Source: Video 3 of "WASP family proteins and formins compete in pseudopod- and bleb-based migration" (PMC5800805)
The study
The authors make single and combined knockouts of actin regulators (SCAR/WAVE, WASP and the formin dDia2) in the amoeba Dictyostelium discoideum, and test what each contributes to growth, endocytosis, cell protrusions and migration.

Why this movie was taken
It belongs to the part on WASP and clathrin-mediated endocytosis. A live cell expresses clathrin light chain tagged with mRFP (red, marks clathrin puncta) and WASP tagged with GFP (green). The host is either wild-type or a WASP knockout carrying GFP-WASP as its WASP source; the paper uses both and does not say which is filmed here. Imaging is dual-colour TIRF, which shows only the basal surface, so a structure leaving that surface drops out of view. Panels, left to right: red channel, green channel, merge. One frame per second; printed clock 0 to 179 s. The scale bar length is not stated for the movie (10 µm in the related still figure).

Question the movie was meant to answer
How do the clathrin and WASP signals relate to each other in space and time at the basal membrane?

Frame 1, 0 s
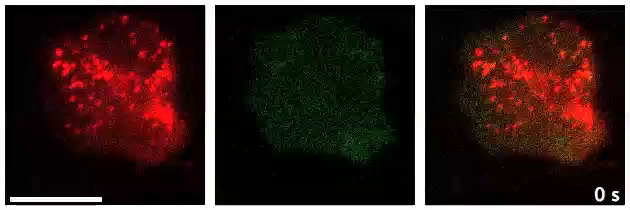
A *Dictyostelium* cell is pressed against the glass, and TIRF shows its basal membrane with the thin layer of cytoplasm above it. Here clathrin triskelia assemble with adaptors into coats that gather cargo and help bend the membrane into pits. In other cells, including yeast, WASP-family proteins join late and activate the Arp2/3 complex, and the resulting branched actin helps drive the pit inward against membrane tension. The movie asks whether WASP comes to clathrin sites in this amoeba, at what stage, and whether clathrin leaves the basal surface afterwards.

At this moment the cell has many clathrin structures but no clear WASP recruitment. Clathrin light chain marks scattered, separate puncta, probably coated pits at different stages of assembly, while GFP-WASP is spread faintly through the footprint without convincing spots, as expected of a mostly cytosolic, inactive pool. If WASP acts only briefly on each pit, a single frame could easily catch none, and weak spots could be lost in the noise. The larger, merged clathrin masses are too big for single pits and are probably clustered pits or clathrin on internal membranes close to the glass. One edge has few puncta but diffuse signal from both proteins, perhaps a protrusion, though its movement cannot yet be judged.

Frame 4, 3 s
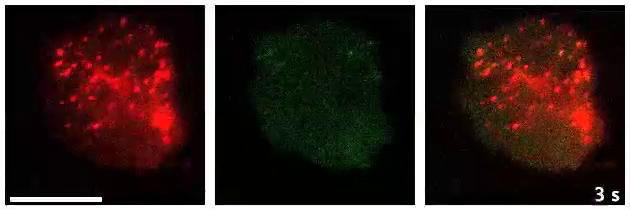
The cell is spreading its puncta-poor edge over the glass. Beside the lobe seen at the start, new footprint fills the concave margin, most clearly between 2 and 3 s, leaving a broad rounded front. This supports the earlier guess of a protrusion. Diffuse clathrin and GFP-WASP signal fills the new area without a bright WASP rim, so cytoplasm entering the newly attached region can explain it.

Many separate clathrin puncta hold their positions, as expected of coats anchored to the plasma membrane. The merged central mass rearranges within seconds, which fits mobile clathrin on internal membranes better than fixed pits. Near the large mass at the cell's side, a discrete punctum brightens, either a growing coat or clathrin moving into the TIRF layer.

Faint GFP-WASP spots now emerge on the side opposite the protrusion, and one overlaps a clathrin punctum. This could be early recruitment, but it is barely above noise and that clathrin has not left.

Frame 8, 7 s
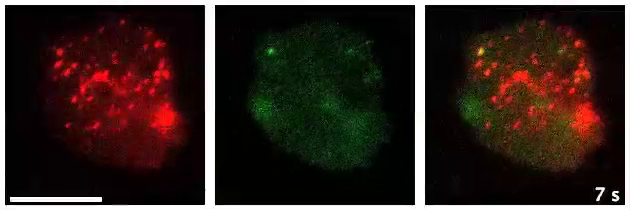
WASP is now being recruited to a clathrin-coated site. On the side opposite the earlier protrusion, the faint GFP-WASP spot noted before builds from near background to a compact, bright punctum by 7 s, still overlapping its clathrin punctum. Clathrin was there first and remains, which fits WASP joining an assembled coat late, probably to trigger Arp2/3-driven actin. Neither actin nor internalisation is visible yet. A second, weaker WASP spot peaks near 6 s and fades by 7 s; neighbouring clathrin puncta flicker too much to say which pit it served.

GFP-WASP also forms a broad patch at the margin of the puncta-poor region from 6 s, without matching clathrin. This may be a small new protrusion or contact, with WASP in a role separate from pits.

Meanwhile the central clathrin condenses into an arc. The punctum beside the large mass merges with it within about two seconds, making mobile internal clathrin likelier than a growing coat.

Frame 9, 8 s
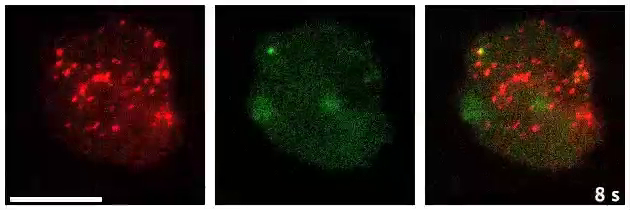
The cell is now recruiting WASP in two ways. At the coated pit opposite the earlier protrusion, GFP-WASP stays compact and bright while clathrin remains beneath it, so recruitment has lasted beyond a single frame without the coat leaving. If WASP is activating Arp2/3 here, the pit has not yet moved out of the TIRF layer.

Separately, the broad WASP patch at the margin strengthens, and a second one becomes distinct under the cell body, where clathrin is sparse. Since diffuse clathrin does not rise with it, closer contact with the glass is a poor explanation. These are probably cortical WASP domains, perhaps sites of actin assembly, and the central position shows that such patches are not confined to the edge.

The large clathrin mass at the side shrinks within one second into several smaller pieces. That is too fast and extensive for ordinary pit internalisation, and fits clathrin-bearing internal membranes moving away from the glass.

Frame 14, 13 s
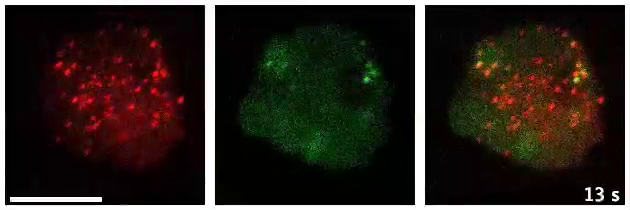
The cell now repeats the clathrin-then-WASP sequence at several sites. Along the edge across from the first pit, clathrin puncta already present at 8 s acquire GFP-WASP faintly at 9 s and as distinct spots from 11 s; coats next to the first pit do the same from 11 s. Clathrin stays in place beneath them, strengthening the case that WASP joins existing coats.

At the first pit, WASP remains compact through 10 s, then WASP and clathrin fall together over 11 to 12 s. This joint loss fits internalisation out of the TIRF layer, but uncoating or disassembly could look similar, and diffuse WASP around the site blurs the ending.

The cell margin advances at the earlier WASP patch as WASP there spreads and dims, supporting a protrusion. The central patch fades by about 12 s, and another forms near the puncta-poor margin by 12 to 13 s, so these domains are transient. Beside the edge cluster a zone opens that loses diffuse GFP-WASP and diffuse clathrin yet keeps sharp clathrin puncta; probably a large vacuole or other organelle displaces cytosol there while the plasma membrane stays attached. Central clathrin breaks up from 10 s into smaller puncta, probably because internal membranes rearranged, not through synchronous pit uptake.

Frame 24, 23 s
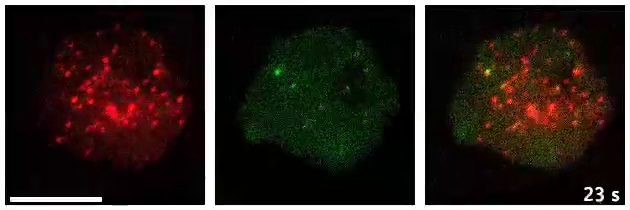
WASP-marked coats are now leaving the basal surface, while a WASP-poor neighbour stays. In the edge cluster, several clathrin puncta carry strong GFP-WASP through 16 s, and it is almost gone by 19 s; most of the associated clathrin goes with it. The clathrin punctum beside them, which had little WASP, remains at 23 s. A second site further along that edge carries clear WASP from about 15 to 20 s. Its clathrin has already halved by 18 to 19 s, and WASP follows by 22 s, leaving faint clathrin, so here the coat thins while WASP is still bright. This selective loss argues against bleaching or local detachment and favours internalisation, though rapid uncoating is not excluded.

Across the cell, earlier WASP spots fade and another pit gains a bright focus from 19 s, so the pits run on independent clocks.

The broad WASP patch near the puncta-poor margin fades by 16 s; another forms nearby by 18 s and is gone by 23 s, without matching clathrin puncta. The cytosol-poor zone beside the edge cluster stays sharply bounded, with clathrin puncta still inside it. Central clathrin coalesces again from 20 s, probably as internal membranes return towards the glass.

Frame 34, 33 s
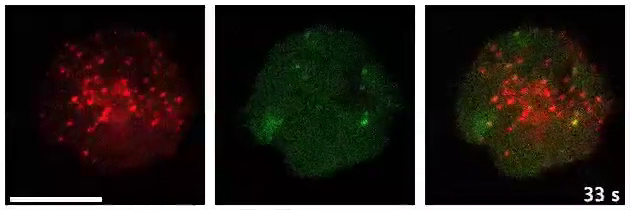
The cell keeps pairing late WASP recruitment with coat loss, now at a new set of pits. The pit that was bright at 23 s loses WASP and most of its clathrin by 26 s. A clathrin punctum near the opposite edge, already strong at 23 s, gains WASP from 26 s, and both are largely gone by 33 s. Near the centre, a WASP-positive site vanishes between 28 and 30 s while an adjacent clathrin punctum stays, again favouring site-by-site internalisation, though uncoating remains possible. Another coat, visible beforehand without much WASP, acquires it by 30 s and still holds both at 33 s.

The puncta-poor margin pushes out a new lobe by 28 s, with diffuse WASP enriched inside it, then dimming. Broad patches also appear by 30 s at two other margins; one persists around a clathrin punctum but extends well beyond it. These probably reflect cortical WASP activity, although closer contact could contribute. Central clathrin continues to reshape within seconds, as expected of mobile internal membranes.

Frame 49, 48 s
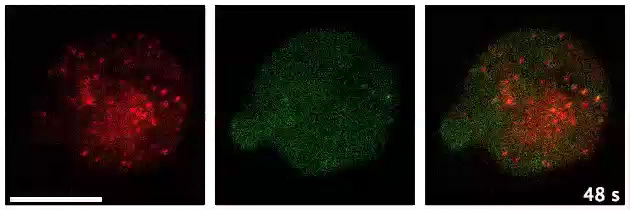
The cell gives its cleanest example yet of WASP recruitment to one coat. A clathrin punctum on the protrusion side, present since 33 s, shows no clear WASP through 40 s, gains it by 43 s and carries a bright focus at 46 s as its clathrin dims. By 48 s both are nearly gone, while the clathrin punctum beside it persists. Such selective loss fits WASP-driven actin helping the pit inward, although uncoating could look similar. The WASP-positive pit at the opposite edge loses its focus by 38 s; from 46 s a fainter one starts over a different clathrin punctum further along that edge.

The broad WASP patch around a pit fades by 36 s, leaving a compact spot on the clathrin, so the two were probably separate pools. That spot lasts to about 40 s, and its clathrin, already thinning, is gone by 42 s. A lobe emerges near that patch by 40 s and extends through 46 s. Its diffuse WASP enrichment with little clathrin suggests cortical activity, but no bright rim shows WASP driving the front. Other patches peak near 38 s and fade.

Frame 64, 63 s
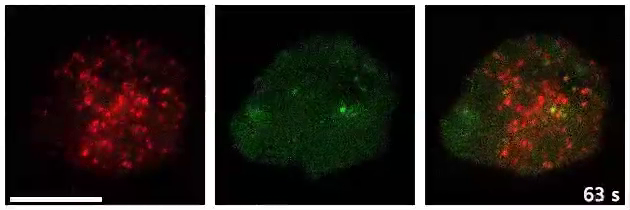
The cell again recruits WASP to single coats, with neighbouring pits on separate clocks. The faint WASP site at the edge opposite the lobe strengthens by 53 s, then loses WASP and clathrin by about 58 s. Two clathrin puncta just inside it persist, again favouring local internalisation over detachment, with uncoating still possible. Further inward, two adjacent sites gain WASP between 53 and 56 s. One peaks at 58 to 60 s and dims by 63 s, when the other becomes the brightest. Crowded clathrin there hides whether the first coat left.

The lobe's WASP enrichment peaks around 50 to 53 s while the cell fills the notch beside it, then dims as the front broadens. This suits transient cortical activity during spreading, though cytoplasmic thickness or contact may contribute. Another broad patch peaks near 56 s at a separate margin and fades by 60 s.

Central clathrin splits into many smaller clusters by 63 s, probably remodelling internal membranes rather than many new pits.

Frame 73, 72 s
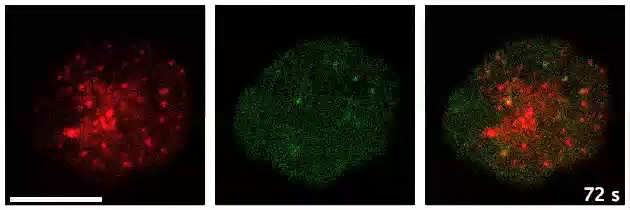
The cell starts WASP recruitment at a new coat as an older event ends. The brightest focus at 63 s weakens within a second and is gone by 65 s, and its clathrin punctum goes with it, while the punctum immediately beside it persists. Dimmer, blurred WASP then gathers over that neighbour until about 70 s, and the neighbour itself is much weaker by 72 s. This favours adjacent pits leaving one after the other, with uncoating still possible. Nearer the lobe, a clathrin punctum present since 63 s shows only a hint of WASP at 69 s, then a compact focus at 72 s while its clathrin remains, again placing WASP after coat assembly.

WASP in the lobe does not simply keep dimming: it flares at 64 s and fades by about 70 s, again without matching clathrin puncta. This suits pulsed cortical activity. Meanwhile a small lobe pushes out at another margin by 64 to 66 s without such enrichment.

Central clathrin coalesces by 66 s, shifts toward the lobe into a dense mass by 70 s, then separates by 72 s. Anchored pits could not travel like this, so mobile internal membranes remain likelier.

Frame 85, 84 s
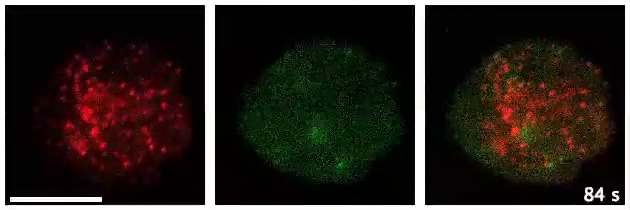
The cell completes another WASP event at the coat near the old lobe. GFP-WASP stays bright there through 76 s, dims by 78 s and is gone by 80 s. Its clathrin punctum dims too, but it blurs into the moving clathrin around it, so departure is likely rather than clean. A coat near the opposite edge gains a bright WASP focus by 74 s and loses most of it by 78 s, yet its clathrin never disappears and only thins slowly through 84 s. WASP loss therefore does not always take the coat with it: this attempt may have failed, or only part of a cluster of coats was taken up.

A broad, clathrin-poor WASP patch appears at another margin by 76 s, peaks near 78 s and disperses by 82 s. The nearby edge bulges by 80 s as the old lobe draws back slightly, suggesting cortical activity linked to spreading. By 82 s a compact WASP focus lies beside a pre-existing clathrin punctum there, probably a separate endocytic recruitment. At 84 s a rounder patch emerges under the cell body, next to shifting internal clathrin.

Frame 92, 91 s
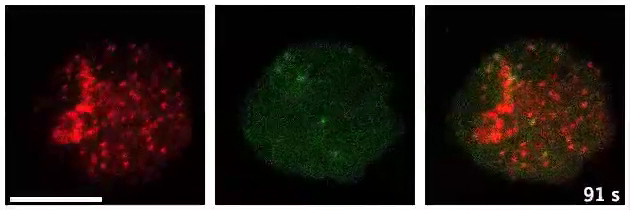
The cell is remodelling a large clathrin-bearing compartment that does not recruit WASP in proportion. Beside the central clathrin, a compact mass brightens by 86 to 88 s, opens into a ring by 90 s and joins a branching band by 91 s. Anchored pits could not reorganise this way, so internal membranes near the glass remain likelier. In *Dictyostelium*, clathrin also associates with the contractile vacuole, a possible identity here, though endosomes or Golgi-derived membranes could also fit. The lack of matching WASP across this structure suggests that abundant clathrin alone does not recruit it.

The round WASP patch under the cell body disperses by about 88 s, and the focus near the margin fades too. A compact WASP spot then appears close to the former patch by 89 s and persists at 91 s over weak clathrin, probably a new pit event. Another broad WASP patch develops from 88 s near the upper end of the clathrin band and contains a brighter focus by 91 s; crowding there prevents assigning it to a single coat.

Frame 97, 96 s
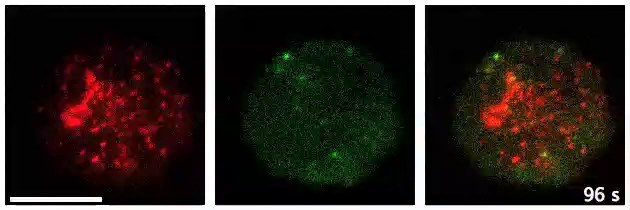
The cell ends one WASP event and builds two others, each on its own schedule. The compact GFP-WASP spot under the cell body lasts to 93 s, fades at 94 s and is gone by 95 s. Its clathrin was already weak, so this loss fits a finishing pit but cannot show that the coat left. Near the upper end of the clathrin band, the WASP focus sharpens by 93 to 94 s, then dims by 96 s. As it dims, WASP in the neighbouring marginal patch concentrates into a compact spot that is brightest at 96 s, with only weak clathrin beneath; this could be a late-stage pit. Near the opposite margin, faint WASP over a clathrin punctum tightens into a focus by 94 s and persists.

The ring in the large clathrin compartment collapses by 93 s into a wedge, then a bent band, still without matching WASP. A nearby clathrin punctum brightens at 94 s without WASP, perhaps a growing coat or clathrin arriving from inside.

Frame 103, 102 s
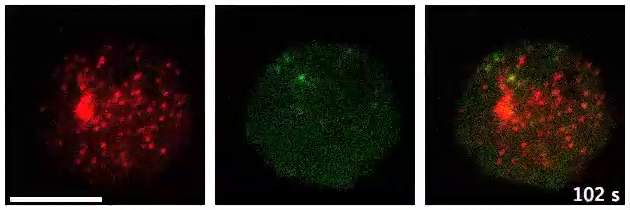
The cell finishes two WASP events and sustains another beside the shrinking arm of the clathrin compartment. The WASP focus opposite that compartment is still bright at 97 s and gone by 98 s, but a clathrin punctum remains at the site through 102 s. WASP was therefore released without a visible coat departure, unless a close neighbour hides one. At the margin near the compartment, WASP stays compact to 98 s, then fades by 102 s; clathrin was too weak there to show a coat leaving. A weaker WASP spot just beside it, distinct since about 95 s, persists.

WASP at the upper end of the clathrin band recovers from 97 s and remains bright at 102 s, so its earlier dimming was not a clean ending; either one site fluctuated or an adjacent pit took over. As the band draws away, WASP stays in place, suggesting attachment to the plasma membrane rather than to that compartment.

The compartment condenses into a compact mass and sheds a thinning upper fragment by about 100 s. WASP peaks briefly at its edge at 100 s and is lost by 102 s, probably at a nearby pit, but crowding prevents assignment.

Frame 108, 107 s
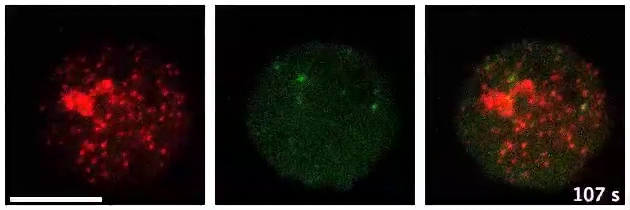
The cell starts WASP recruitment at a new coat while an older site holds its WASP unusually long. Near the margin far from the clathrin compartment, GFP-WASP is only faint at 103 to 104 s, becomes a compact focus by 105 s and stays through 107 s over a clathrin punctum that has not left, again fitting late arrival at an assembled coat.

The focus beside the compartment persists without moving, now about 10 s after its recovery at 97 s. Meanwhile the clathrin mass sends out an arm by 105 s and becomes a branched, lobed structure by 107 s. WASP follows neither the arm nor the lobes, strengthening the case that this site is anchored to the plasma membrane while internal membranes remodel nearby.

At the margin nearest the compartment, the bright focus has ended, and the weaker WASP spot beside it remains through 107 s over faint, thinning clathrin. Two neighbouring sites there have thus run on separate clocks, one brief and bright, the other weak and lasting more than 10 s.

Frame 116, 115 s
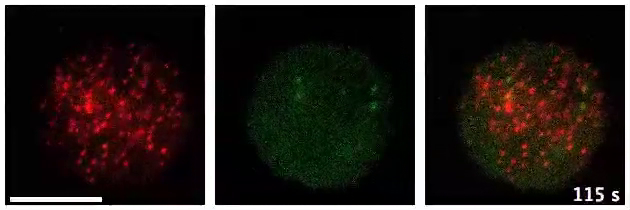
The cell lets its large clathrin compartment disperse while WASP continues on a separate schedule at the pits. The mass is still dense at 108 s, divides into three lobes by 110 s, dims from 112 s and is reduced to a short streak among small puncta by 115 s. Many puncta elsewhere persist, so the whole base has not lifted off; internal membranes probably fragmented or withdrew above the TIRF layer. A contractile vacuole remodelling could do this, but its identity remains unproven. No WASP burst accompanies the loss.

The long-lived WASP focus beside it stays bright to 108 s and drops sharply by 110 s, leaving faint signal through 115 s, while most of the nearby compartment is still present. The weak marginal spot also disappears by 110 s.

At the far margin, the focus that formed by 105 s is strong at 110 to 112 s, then fades. Its clathrin thins steadily beneath it, to about half by 115 s, so this coat is leaving or coming apart slowly. A second, weaker WASP spot is clear beside it by 110 s and persists, probably at a neighbouring pit whose clathrin also thins.

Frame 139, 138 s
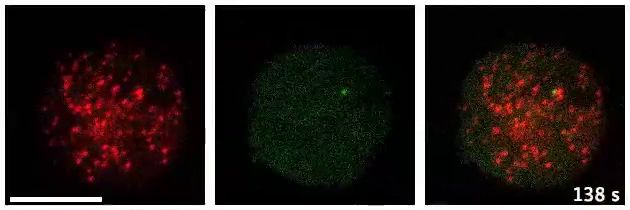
The cell now concentrates WASP at one persistent site, although many clathrin puncta remain. The older WASP spots finish first. The long-lived one near the former clathrin compartment is lost by about 118 s, and a weaker one beside it by 123 s. At the far margin, the focus that began by 105 s holds on until 125 s over a slowly fading coat, then WASP and clathrin vanish together by 126 s, fitting a slow internalisation of about 20 s or a slow uncoating.

Meanwhile a faint GFP-WASP spot forms over weak clathrin by 123 s, sharpens by 130 s and is still bright at 138 s. At 127 to 128 s a separate, brighter clathrin body comes in beside it from the cell edge and by 130 s stretches up to the site, with WASP staying at one end. The rise in clathrin is therefore an arrival, probably of an internal membrane or a neighbouring cluster, rather than growth of this coat. The pit itself may be slow or stalled.

Central clathrin regathers into shifting bands by 130 s and loosens by 138 s, without matching WASP. The footprint stays round, with at most a faint broad WASP patch near 125 s, suggesting a pause in cortical activity, though GFP bleaching could hide weak recruitment.

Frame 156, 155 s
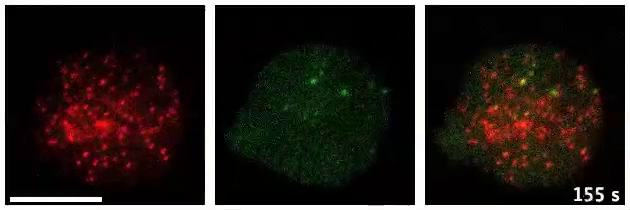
The cell brings WASP to new coats while its long-lived site finally weakens. One clathrin punctum, distinct from at least 144 s, has no clear WASP until a faint signal at 152 s and carries a bright focus by 155 s with its clathrin still present, again placing WASP after coat assembly. Another focus forms at the nearby edge by 152 s over weak clathrin. These new spots weaken the idea that bleaching explained the earlier quiet.

At the persistent site, the elongated clathrin cluster thins by 144 s while WASP stays, brightening to 149–152 s before dimming. This supports a neighbouring coat or internal membrane having drifted past; the pit itself still holds weak clathrin, so its uptake is not shown.

From 149 s the cell also pushes out a clathrin-poor lobe with only diffuse GFP-WASP. Its advance without a WASP rim suggests another actin regulator, probably SCAR/WAVE, drives it. Internal clathrin gathers behind the lobe.

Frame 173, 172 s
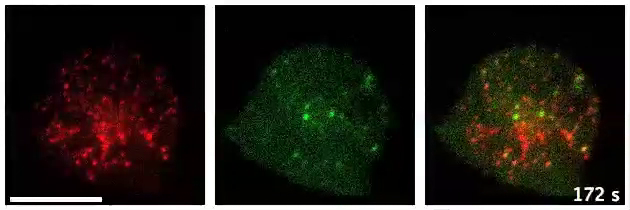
The cell completes one WASP cycle and then fires a run of neighbouring pits. The coat that gained WASP at 155 s peaks at 159 to 160 s and loses its focus by 162 s. Its clathrin thins throughout and is down to about half by 162 to 164 s, though nearby puncta persist. That again fits internalisation, with uncoating possible. Under the cell body, several WASP foci appear over clathrin by 161 s and strengthen through 166 s within a broader WASP-enriched area. Across the footprint, simultaneous foci rise from about three at 155 s to ten at 168 to 170 s, so recruitment itself has surged and the earlier quiet was not loss of fluorescence. The foci end separately: one still shows WASP with little clathrin at 169 s and is gone by 172 s, while its neighbour brightens and another has newly formed. WASP thus seems to outlast the visible coat briefly at some sites.

Edge sites also flare at 169 s, but clathrin dims across that whole side, so their coats' departure cannot be judged.

From about 161 s a second clathrin-poor lobe spreads at a separate margin with only diffuse GFP-WASP, again suggesting WASP is not concentrated to drive this front. Internal clathrin disperses from one mass and streams toward the lobe without matching WASP.

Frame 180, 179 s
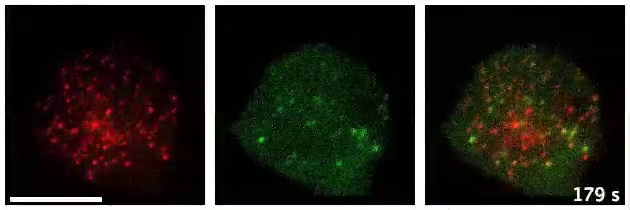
The cell ends the movie with two of its clearest WASP cycles. Near the recently extended lobe, a clathrin punctum with faint GFP-WASP at 172 s loses much of its clathrin at 175 s as WASP climbs to a peak at 176 s; by 178 s both are nearly gone, while nearby clathrin puncta remain. At the edge beside that lobe, WASP builds over a steady clathrin punctum to the brightest focus of this interval at 177 s, then falls as that clathrin dims to under half by 179 s, beside a punctum that stays. Both favour local internalisation over detachment, with uncoating still possible. Of the foci under the cell body, one stays bright to 174 s and is lost by 176 s; the other fades gradually and ends at about the same time. New foci form over clathrin at the opposite edge and near the lobe by 179 s, so recruitment continues at a high rate.

Internal clathrin withdraws its streak toward the lobe by 174 s and breaks into smaller clusters without matching WASP.

Across the movie, WASP usually joins existing coats late and lasts about 10 s, and clathrin usually falls as WASP peaks. This fits WASP triggering Arp2/3 actin during uptake, but actin was not imaged, and timing alone cannot show that WASP is required.

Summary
Clathrin assembles coats on the basal membrane of this *Dictyostelium* cell. GFP-WASP joins a few of them at a time, each on its own schedule, and is otherwise diffuse, as expected of a mostly inactive pool. At 0 s the cell has about 60 clathrin puncta but no clear WASP spots. The first focus forms over existing clathrin by 7 s and is lost with it by 12 s. Similar events recur throughout, for example at the edge (11–20 s), on the protrusion side (41–48 s) and near a late lobe (172–179 s). A WASP focus typically lasts about 10 s (middle half 8–15 s), but a few last 20 to nearly 40 s. Foci come in waves: up to seven at once at 11–20 s, only one at 126–150 s, and about ten at 165–177 s. In other work on *Dictyostelium*, WASP puncta last about 7 s and carry Arp2/3 and F-actin (PMC6926487); branched actin probably helps drive pits inward here too, but actin was not imaged. Meanwhile larger clathrin masses, probably internal membranes, condense and disperse (notably 84–115 s) without matching WASP. The cell also extends lobes, some with diffuse WASP enrichment and others without.

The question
WASP forms brief foci on a minority of clathrin puncta at any moment, nearly always after the coat is visible. At 32 of 34 well-tracked foci clathrin was there beforehand, against 18% of random positions. Clathrin holds steady as WASP arrives, begins to fall as WASP nears its peak, and the two are usually lost within about 2 s of each other. Clathrin dropped below half at 23 of those 32 sites, but at only 11% of WASP-free puncta over a similar time. So colocalisation, order and joint loss are clear. The best frames are 33–48 s, where an established coat gains WASP and both vanish while a neighbour stays; 60–72 s, where two adjacent coats go in turn; and 172–179 s. Exceptions include coats that outlive their WASP (74–84 s and 97–102 s) and crowded or weak sites. Loss from TIRF favours internalisation but does not exclude uncoating, and timing cannot show that WASP is required.

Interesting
1. Broad WASP patches form without matching clathrin (6–16 s, 64–70 s, 76–88 s), sometimes beside an advancing margin. WASP may have a pulsed cortical role. Moderately sure, since closer contact or thicker cytoplasm could contribute. Test: add a membrane or inert cytosolic marker and an Arp2/3 or actin reporter.

2. A clathrin-rich compartment becomes a ring, a band and a compact mass, then disperses (90–115 s), without proportionate WASP. Clathrin alone may not recruit WASP, which perhaps needs plasma-membrane lipids or adaptors. Fairly sure that it is internal, unsure of its identity. Test: co-image the contractile-vacuole marker dajumin and a PI(4,5)P2 probe.

3. WASP lifetime and recruitment rate vary together. The longest sites (90–117 s, 103–125 s, 117–155 s) fall in or just before the quiet, round phase, and the late surge of new foci follows renewed lobe extension. Membrane tension or supply of WASP activators might change with spreading; the long sites could also be stalled or successive pits. Low confidence, from one cell. Test: track isolated pits with an actin reporter in many cells while changing membrane tension.

